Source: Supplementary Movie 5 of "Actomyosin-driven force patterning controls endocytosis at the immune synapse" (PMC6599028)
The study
The authors place primary naive mouse spleen B cells on soft polyacrylamide gels (about 500 Pa) and use traction force microscopy, in which fluorescent beads in the gel are displaced when a cell deforms it. They ask how forces and the cytoskeleton are organised where the cell meets the gel. The B cells carry a receptor specific for hen egg lysozyme (HEL), the antigen coated on the gel.

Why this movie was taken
To follow actin at the cell-gel interface. The cell expresses LifeAct-GFP, which labels F-actin. The movie has no detailed caption; the panels appear to be transmitted light with the clock (left), the 0.2 µm far-red beads in the gel (middle) and LifeAct-GFP (right). The cell is presumably untreated and on HEL. Imaging was by spinning disk confocal, focused on the bead plane, starting around cell arrival. The clock reads min:s, from 00:00 to 28:50, about 5 s per frame. No scale bar is visible; if the usual 108 nm pixel applies, each panel is about 9 µm wide.

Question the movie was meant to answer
Where and when does F-actin appear at the cell-gel interface, and how does its distribution change over time?

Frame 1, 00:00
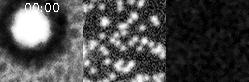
The naive B cell is still round and apparently has not engaged the gel: it focuses transmitted light like a small lens above the bead plane, while LifeAct-GFP shows no structured F-actin there. Naive B cells carry a cortex of actin and myosin beneath a membrane studded with microvilli, and here their receptors recognise the HEL fixed to the gel. In earlier work, receptor binding to surface-held antigen triggers Syk-family and PLCγ2 signalling, which remodels actin. The cell spreads, gathers receptors into an immune synapse, and can pull on antigen with myosin II to test its affinity and extract it for presentation to T cells.

The gel, at about 500 Pa, is soft enough to yield to such pulling, so its embedded beads report force while LifeAct reports where filaments build up. Together they can show whether actin gathers at the rim, in the centre or in transient patches, and whether the gel moves with it. The beads are scattered through the field, but a single frame cannot show displacement, so this is only a provisional baseline. The dark LifeAct panel does not mean that the cell lacks F-actin; its cortex probably lies above the thin confocal slice.

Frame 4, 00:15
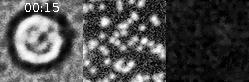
The B cell is settling onto the gel but does not yet grip it firmly. Within 15 s its lens-like glare gives way to a bright rim around darker internal detail, as expected when a sphere sinks toward the focal plane. The wider outline is therefore mostly a focus effect and not evidence of spreading. The cell also drifts sideways, first one way and then back, and is still shifting by about a micrometre in the last 5 s, so any receptor-HEL bonds are probably too few to anchor it.

The beads keep their pattern, so the cell exerts no visible traction, which strengthens the first frame as a rest reference. LifeAct shows no structured F-actin at the gel, only a faint haze under one side of the cell at the end, barely above noise. That could be the cortex or microvilli just reaching the optical slice, and it needs to persist before it counts as contact.

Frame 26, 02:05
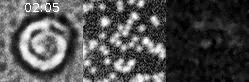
The B cell is probing the gel with brief contacts and begins to pull on it. LifeAct rises just above background as a spot near one edge at 00:40-00:55, returns at the same place at 01:15-01:30, and returns again from 01:50. A faint arc forms on the opposite side at 01:30, and small spots lie beneath the cell centre by 02:05, yet the signal is almost gone at 01:10 and 01:45. F-actin that comes and goes like this fits microvilli or small protrusions touching down and withdrawing, with no stable actin ring; vertical bobbing through the thin slice could also contribute. Its return to one place suggests that a contact survives there between flares, perhaps because receptors already hold HEL.

The cell stays about 5.5 µm wide, so it has not spread, but its drift has largely stopped by about 00:45, as expected if bonds accumulate. Beads beneath it shift relative to their neighbours at 01:15-01:25, largely spring back, and shift again from 01:55, while distant beads hold still. That reversal fits a short elastic pull on the gel. Beads at the cell margin move inward by only about 0.03 µm, so the force is weak and local, and a slight change in bead depth remains possible.

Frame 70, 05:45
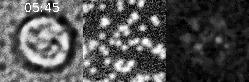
The B cell keeps returning to the same few contact sites, builds stronger F-actin at them, and is now clearly deforming the gel beneath it. LifeAct flares repeatedly between 04:15 and 05:25 at the edge site first used at 00:50. A second site, about 1 µm from the cell centre, is bright from 04:40 to 05:20 and again at 05:45; a third lies under the centre, and a fourth at another part of the edge from about 03:55. Each flare lasts only seconds to tens of seconds, but the places persist, so contact appears to outlive the actin. Receptors held by HEL could seed renewed assembly there, though HEL and receptor are not imaged. Only a partial arc forms at the rim, at 03:55, and it does not last.

Beads under the cell shift by a few tenths of a micrometre, and two nearly merge by 05:45, while distant beads stay put, so the force is local. Beads at the cell margin move inward by about 0.05 µm around 02:35, then return close to rest, so the first centripetal pull is weak and brief, and the central shifts follow no simple inward pattern. The cell stays about 5.5 µm wide, so force begins without spreading.

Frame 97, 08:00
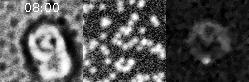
The B cell contracts, squeezes out a lobe and pulls the gel inward beneath it. Until about 07:15, LifeAct still shows faint, changing patches at the recurring sites. One at the edge becomes the brightest structure by 08:00. At 07:40, F-actin first outlines much of the contact edge, and by 08:00 it forms an uneven ring about 4.5 µm wide around a dimmer centre. A flattening underside could explain this, with receptor signalling driving actin assembly at its margin, though more cortex entering the optical slice could contribute.

Between 07:15 and 07:40 the cell body narrows from about 5.5 to 5 µm and lenses light more strongly, as a rounding cell should. From 07:50 it pushes out a lobe beyond most of the F-actin ring, with the bright patch near its base by 08:00. Over the same seconds, beads around the contact margin move inward from about 0.03 to 0.07 µm, while distant beads hold. Narrowing, a lobe and a centripetal pull together fit a whole-cell cortical contraction that pressurises the cytoplasm and drives it through a weak place in the cortex, as in a bleb. Myosin II is the likely motor, but it is not imaged. Beads beneath the centre rearrange less regularly.

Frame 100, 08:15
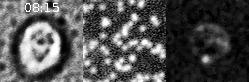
The B cell takes back its lobe within about 15 s while its contact stays in place and still pulls the gel inward. The constriction at the lobe's base fills in by 08:10, and by 08:15 the body is a smooth oval. The lobe was therefore a brief shape change, not a lasting polarity; cortical contraction pulling a bleb-like bulge back in is one guess. The body also swings sideways by roughly half a micrometre, yet the LifeAct footprint hardly moves, which suggests that bonds to HEL now hold the underside.

The bright F-actin site at the contact edge persists in every frame. The rest of the ring turns over faster: one flank brightens and extends inward at 08:10, then dims within 5 s, leaving an uneven arc. Beads around the margin stay about 0.07-0.08 µm inward, and one beside the persistent patch leaves its cluster and moves inward by nearly half a micrometre. The pull is therefore centripetal and strongest close to this patch. Actin could anchor or generate that force, but the movie does not separate the two.

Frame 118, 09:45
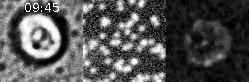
The B cell relaxes its pull on the gel, widens its contact slightly and rebuilds the F-actin within it every 15-30 s. Margin beads return from about 0.07 to 0.02 µm inward by 09:45, and the footprint grows from about 4.5 to 5 µm, so the gel recoils elastically once the contraction passes. The edge site fades almost to background by 08:45, then brightens near the same place at 09:15, so it is a recurrent hotspot and not a lasting anchor. Bonds to HEL or local receptor signalling may favour repeated assembly there.

F-actin also flares inside the contact, near its centre. It is a small spot at 09:15, the brightest structure by 09:30 and only a trace at 09:45, when F-actin again outlines much of the edge. Beads close to this patch bunch together at 09:30 and look more separated at 09:45, while distant beads hold still. This fits a transient actin protrusion tugging on antigen, though one coincidence cannot show cause, and beads elsewhere under the cell move too. The body notches, rounds up and becomes angular again, but these changes do not dislodge the underside.

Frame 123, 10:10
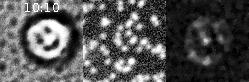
The B cell moves its strongest F-actin assembly from one site to another inside a contact that stays put. At 09:50 LifeAct shows a small spot just inside one flank; it peaks at 10:00, is still bright at 10:05 and has largely faded by 10:10. A second patch near the centre then becomes the brightest, close to where the 09:30 patch left a trace, and F-actin reappears in spots along the edge. The central site thus also looks recurrent, and a patch lasts about 15-20 s, probably as receptor signalling drives local assembly and disassembly.

The gel keeps deforming. Beads beside the central site rearrange between 09:45 and 10:00, before F-actin brightens there, so a patch is not needed at the moment of every bead movement; myosin pulling or strain from neighbouring sites may contribute. Distant beads hold still. The body, angular at 09:55, rounds up by 10:00 and shifts about half a micrometre, mostly after 10:05, over the nearly fixed footprint, so the underside remains attached.

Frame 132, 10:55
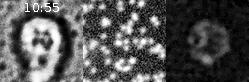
The B cell contracts again and pushes out a second lobe, larger and longer-lived than the one at 08:00, while its underside stays attached. A small bulge appears by 10:20, becomes a broad tail by 10:40, and is still there at 10:55. The body pinches and rounds above it at 10:50, then becomes continuous with it again. At the same time the LifeAct footprint narrows from about 5 to 4.5 µm, and margin beads go from about 0.03-0.04 to 0.07-0.08 µm inward by 10:50. As at 08:00, a lobe above accompanies a centripetal pull below, so cortical contraction probably drives both. The footprint does not follow the lobe, which probably bulges above the gel.

The central F-actin patch fades by 10:25, while a site at the contact edge, near the lobe's base, is visible throughout. Elsewhere F-actin outlines much of the edge from 10:30, then by 10:55 forms a small loop around a dim spot inside one flank. Beads under the central contact shift by a few tenths of a micrometre, sharply between 10:50 and 10:55. The bead beside the lobe-base site stays about 0.3-0.5 µm inward of its rest position, so this site accompanies a sustained pull and not an absence of traction.

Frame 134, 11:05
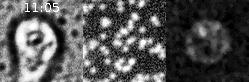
The B cell dismantles its strongest F-actin site and builds another across the contact within 10 s, while its inward pull on the gel continues. The edge site at the lobe's base, steady since 10:20, dims sharply by 11:00 while LifeAct strengthens on an opposite flank. By 11:05, a compact patch just inside the far edge is brightest, and the small loop has opened into an uneven ring around a dim centre. The lobe outlasts the patch at its base, so that patch is not needed to hold it out.

Beads around the margin stay about 0.07 µm inward, and the one beside the fading site remains about 0.3 µm inward, so the strain outlasts the bright patch. Beads beneath the centre move together by a few tenths of a micrometre, and two nearly merge where LifeAct is modest. F-actin brightness and traction are therefore not simply matched; myosin pulling through a sparser network is one possibility. The body and lobe swing sideways by roughly half a micrometre over a nearly fixed footprint, so the underside remains attached.

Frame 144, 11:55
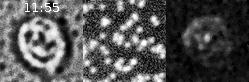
The B cell draws its second lobe back and lets go of most of its pull on the gel. The lobe shortens to a stub by 11:15 and the body is nearly round by 11:20, so a protrusion that lasted about a minute is recovered in roughly 15 s. Over the same time margin beads spring back from about 0.07 to 0.01 µm inward by 11:30, and the F-actin footprint broadens from just under 5 to about 5.5 µm. A fall in whole-cell contraction would explain both, with cytoplasm returning over the contact. By 11:55 a small point reappears on the former lobe side.

The far-edge patch disperses by 11:15, and LifeAct then marks mostly rim arcs. The edge site on the lobe side flares at 11:10 and is visible again at 11:35-11:45, while the bead beside it slides along the margin by a few tenths of a micrometre and moves back outward. F-actin breaks into several patches at 11:45, and from 11:50 one at the recurrent central site dominates. Beads beside it bunch together, as at 09:30. This repeat strengthens a link between central actin and local pulling, but central beads also rearranged at 11:15-11:30 without a bright patch, so other forces act too.

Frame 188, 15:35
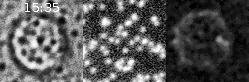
The B cell spreads and widens its contact while pulling only weakly on the gel: the F-actin footprint grows from about 5.5 to 6 µm, and by 15:35 LifeAct traces a thin, nearly continuous rim around a dim interior. The expansion is not steady. At 13:05-13:10 a broad F-actin fan reaches about 1 µm beyond the body on one flank, like a lamellipodium, but it has shrunk back by 13:20. Receptor signalling probably drives such branched actin growth, with too little adhesion to hold each sheet. The body also loses some of its lens-like rim, consistent with flattening.

F-actin still gathers inside this rim. A patch near the opposite flank is very bright from 13:35 to 13:50, again at 14:40-14:45, and from 15:30, but weak at 14:05, 14:30 and 15:00, so it is another recurrent site. The centre flares at 14:15-14:25. Central beads bunch and separate repeatedly, and a bead at the contact margin shifts a few tenths of a micrometre by 14:20 while distant beads hold. Margin beads lie almost at rest near 13:00 and only about 0.03-0.05 µm inward afterwards, so the contact grows when contraction is low.

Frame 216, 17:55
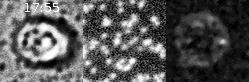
The B cell rounds up and begins a sustained inward pull on the gel, so the flattening inferred at 15:35 was temporary. From 16:45 its lens-like rim strengthens, and by 17:55 the body is narrower in one direction and tapers toward one flank, while the LifeAct footprint narrows by about half a micrometre to under 6 µm. Margin beads, about 0.03 µm inward at 15:30, reach about 0.06 µm by 16:00, peak near 0.13 µm at 17:10 and still stand at about 0.1 µm at 17:55. They converge from all sides while distant beads move far less. Contraction of the body and strain of the gel thus rise together. Cortical myosin is a likely cause, with bonds to HEL probably transmitting the force at the margin.

F-actin on that flank marks the same site at nearly every moment, changing from a streak to a broad patch to a compact spot. This is its longest persistence so far, suggesting local assembly that keeps being renewed. The body indents nearby at 16:00, 16:45 and 17:30, perhaps where contracting cortex is tethered. Elsewhere the thin rim becomes a broader, patchier band, with only brief bright spots. Beads under the centre also rearrange, most clearly between 17:30 and 17:55.

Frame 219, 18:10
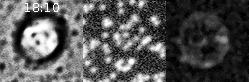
The B cell contracts into a compact, rounder body and abruptly pulls the gel inward beneath it. The taper toward the persistent F-actin site disappears mainly between 18:00 and 18:05, and by 18:10 the body is about 4 µm wide, down from over 5 µm, with stronger lensing as expected of a thicker cell. Within the same 15 s, beads around the contact margin move from about 0.1 to more than 0.15 µm inward, more than during either lobe, while distant beads move far less. Cortical myosin is the likely driver. The LifeAct footprint narrows much less than the body, to about 5.5 µm, and its patchy band becomes a thinner, rounder rim, so the pull is carried by a contact that does not detach.

The flank site holds its place as the body withdraws by about 1 µm, but changes from a compact spot to a dimmer patch reaching inward. The site therefore does not depend on the cell body above it. By 18:10 faint F-actin also forms a small loop inside the opposite half, which needs to persist to count.

A bead near the flank site shifts and looks elongated, and central clusters separate. This ties body contraction to a centripetal gel strain, without showing which structure carries the force.

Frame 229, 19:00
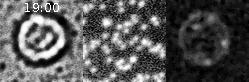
The B cell body relaxes and widens again, but its grip on the gel does not. The body is still about 4 µm wide at 18:20, then grows steadily to about 5 µm by 19:00. Its solid lens-like glare gives way to a bright rim around changing internal detail, as expected if the thicker cell flattens, though its height is not measured. Falling tension in the upper cortex is the likely cause. Margin beads nevertheless stay about 0.18-0.2 µm inward on most sides, their largest displacement so far, over a contact whose size barely changes. The underside therefore keeps pulling while the body above spreads back; a separate contractile network at the contact is one explanation. Only some beads beside the flank site spring back, by 0.1-0.2 µm between 18:45 and 19:00.

F-actin first evens out into a thin rim around 18:35, and the small loop of 18:10 is already gone, so it was transient. By 18:50 the rim breaks up again, and by 19:00 a new patch lies inside it opposite the flank site, with spots at other parts of the edge. The flank site dims at 18:50, as local beads recoil, then becomes compact again, which fits repeated local assembly and perhaps a brief loss of hold. Central beads keep rearranging.

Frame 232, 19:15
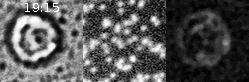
The B cell body slides sideways while its contact stays attached, and its cortex indents beside the persistent flank site. Mostly after 19:05, the body moves about 0.6 µm away from that site without narrowing much. By 19:15 it has a notch facing the site, as at 16:00, 16:45 and 17:30. The recurrence strengthens the idea of a local tether on the shifting cortex. Beads beside the site barely move, however, so the load there may be small, vertical or spread widely.

The flank F-actin holds its place, reaching inward at 19:05 and then compacting again. The rest of the network is reorganised: the spot at the neighbouring edge dims into a broad patch, the far rim weakens, and the patch inside the opposite half draws out into a short streak by 19:15. Two beads close to this streak come together between 19:10 and 19:15, while distant beads hold. This is consistent with inner F-actin helping to gather antigen locally, though other beads beneath the centre rearrange too.

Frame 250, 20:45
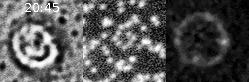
The B cell goes through another contraction and relaxation above an attached contact, and ends with its F-actin gathered into a clear rim. By 19:45 the body narrows to just over 4 µm, takes on a stronger lens-like glare and indents deeply facing the flank site. Margin beads, which had eased to about 0.14 µm inward at 19:25, are drawn in again to about 0.2 µm by 19:40. They recoil to roughly half that by 20:05, while the body is still compact, so the underside lets go before the body widens back to about 5 µm. Cortical myosin probably drives the squeeze. At 20:15-20:30 a thin margin shows beyond the withdrawn body, directly supporting a flat contact wider than the cell above.

The flank F-actin is bright at 19:35-19:40, dims briefly at 19:45 and reassembles at the same place by 19:55, with a strong burst at 20:20, so it is repeatedly renewed. The inner streak of 19:15 does not last, and other inner actin at 20:00-20:15 also disperses. By 20:45, LifeAct traces a nearly continuous rim about 6 µm wide around a dim interior, with brighter spots at the flank site and opposite it.

Margin beads still stand about 0.13 µm inward at 20:45, and central beads spread into a loose ring. Some beads also dim, possibly from vertical displacement.

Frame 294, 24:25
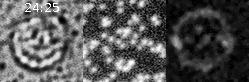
The B cell pushes out and recovers two lobes in succession, then flattens over a slightly wider contact. Cytoplasm bulges beside the flank site at 21:20-21:25 and is withdrawn by 21:30. From 21:50 a second, longer lobe leaves from a neighbouring edge, and it has retracted by 23:10. The cell thus opened a new weak spot instead of swinging one lobe round. Cortical contraction forcing cytoplasm outward is the likely cause: margin beads stand about 0.13 µm inward as both lobes emerge and ease to about 0.07 µm as the second is withdrawn, before another pull near 23:30. F-actin has gaps around the second lobe's base at 21:55-22:00, but bridges the base by about 22:10 with the lobe still out. The body then widens from about 5 to 6 µm, and the footprint reaches roughly 6.5 µm.

The flank site sends an F-actin streak inward at 21:20-21:25, blurs into the rim at 22:00, then reforms in place. An inner patch stays at one position from about 21:10 to 23:20, so the 15-20 s patch lifetime I gave at 10:10 is not general. By 24:25 F-actin is brightest opposite the flank site. A bead at the margin slides sideways toward its neighbours by about 0.3 µm by 21:20, and central beads keep rearranging.

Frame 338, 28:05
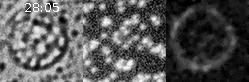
The B cell flattens further and consolidates its F-actin into a rim, as discrete actin sites give way to a thin, nearly continuous ring by 28:05. The flattening is uneven: at 25:00 the body still contracts and notches beside the flank site, then from 26:15 its lens-like edge weakens on one side, sharpens briefly near 27:20, and fades again. The footprint dips slightly, from nearly 7 to about 6.5 µm, at 27:10-27:20, then recovers, so the contact still pulses as it grows.

The flank site is recognisable until about 27:10 but merges into the rim by 27:30, so its long persistence was not permanent. The opposite site vanishes, returns at 26:50-27:30, then goes. Inner patches thin to a faint haze. A peripheral ring with a cleared centre is typical of naive B cells on stiff glass or lipid bilayers, whereas soft membrane sheets favour foci throughout, where antigen is extracted (PMC6917489). This cell moves from the second pattern toward the first; uptake is not visible here.

Margin beads stay about 0.1 µm inward, wavering between roughly 0.07 and 0.14 µm, so the ring-shaped contact goes on pulling centripetally. Central beads change from a cluster to diagonal rows by 25:00, then a loose loop by 28:05, so the actin-poor centre is strained too, perhaps through sparse filaments or force transmitted from the rim.

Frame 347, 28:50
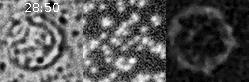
The B cell ends the movie with a spread contact about 7 µm wide that holds its size while its actin-rich edge stays active. LifeAct brightens into a broader band along one margin at 28:30, then thins again within about 10-20 s. By 28:50 the rim is uneven and carries two short points, each reaching about half a micrometre outward; the one on the flank also showed at 28:10 and 28:35. Brief, local bursts of actin assembly probably probe for more HEL. Only faint, changing spots remain inside, so consolidation at 28:05 meant a stable ring position, not stable filaments.

The body stays flat, though its contours and internal detail keep shifting. A bead cluster beneath the margin opens gradually by a few tenths of a micrometre near the 28:30 band, while the central loop draws into a diagonal row and distant beads hold. The gel is therefore strained at both rim and centre: F-actin has moved from scattered patches to a ring, but deformation has not become purely peripheral.

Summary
A naive B cell tests surface-bound antigen by linking receptor signalling to actin assembly and mechanical force. Here the cell arrives round, without structured F-actin at the HEL gel (00:00), and soon touches it at a few places that it uses again and again. Local bead displacement begins by about 02:05 and is clear by 05:45, while the cell is still about 5.5 µm wide, so it deforms the gel before it spreads. From 08:00 to 12:00 it twice contracts, puts out a lobe and pulls the gel margin inward by 0.07-0.08 µm; after the second lobe the gel springs back almost fully as the contact widens.

The contact reaches about 6 µm by 15:35. From about 16:00 the inward pull builds, peaking near 0.2 µm as the body rounds up at 18:15 and again at 19:40. It then eases to about 0.1 µm and never ends. After two more lobes the cell flattens, and by 28:05-28:50 a rim nearly 7 µm wide surrounds an actin-poor centre. Myosin II and receptor signalling were not imaged here, but in the study's companion stress maps a myosin II-deficient cell exerts almost no stress, while a wild-type one pulls toward its centre in pulses.

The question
Where and when LifeAct appears is fairly clear: almost nothing at 00:00, a flickering edge spot from about 00:45, stronger flares at a few fixed sites by 05:45, an uneven ring at 08:00, flares at edge and centre to about 12:00, a rim with a lasting flank site from about 15:30, and a peripheral ring by 28:05. The trend runs from recurrent foci to a ring, with overlap and reversals. Early dim signal could partly reflect cortex entering the optical slice. Traction is centripetal at the margin and irregular under the centre. Its strongest pulls accompany contraction of the whole body, while local LifeAct brightness matches local pulling poorly. This is a single cell, no traction map is shown, and displacements are measured from its own first frames.

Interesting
1. F-actin reassembles at the same sites: up to 12:00, about 60% of bright spots fall on six places covering about 15% of the contact, and a flank site lasts from about 15:30 to 27:10. Local HEL or receptor clusters could seed renewal. Recurrence is fairly certain, its cause is not; elsewhere, foci on soft membrane sheets appear stochastically (PMC6917489). Imaging labelled HEL and receptor with LifeAct, or patterning HEL, would test this.

2. Body contraction, lobes and gel pulling go together (08:00, 10:50; without a lobe at 18:10 and 19:40), and the contact often narrows by about half a micrometre. A contracting cortex could both pressurise the cytoplasm and pull through HEL bonds. The timing is clear, except that the underside still pulls as the body widens at 19:00 and lets go first at 20:05, so two contractile networks may exist. Imaging myosin with traction, and adding blebbistatin, would test this.

3. The gel stays strained under and around the actin-poor centre to the end. Sparse filaments, vertical pulling or force from the rim could explain the central movement, whose source is uncertain; some bead dimming may be bleaching. Three-dimensional traction microscopy with a final cell-free reference, plus local actin disruption, would separate these.

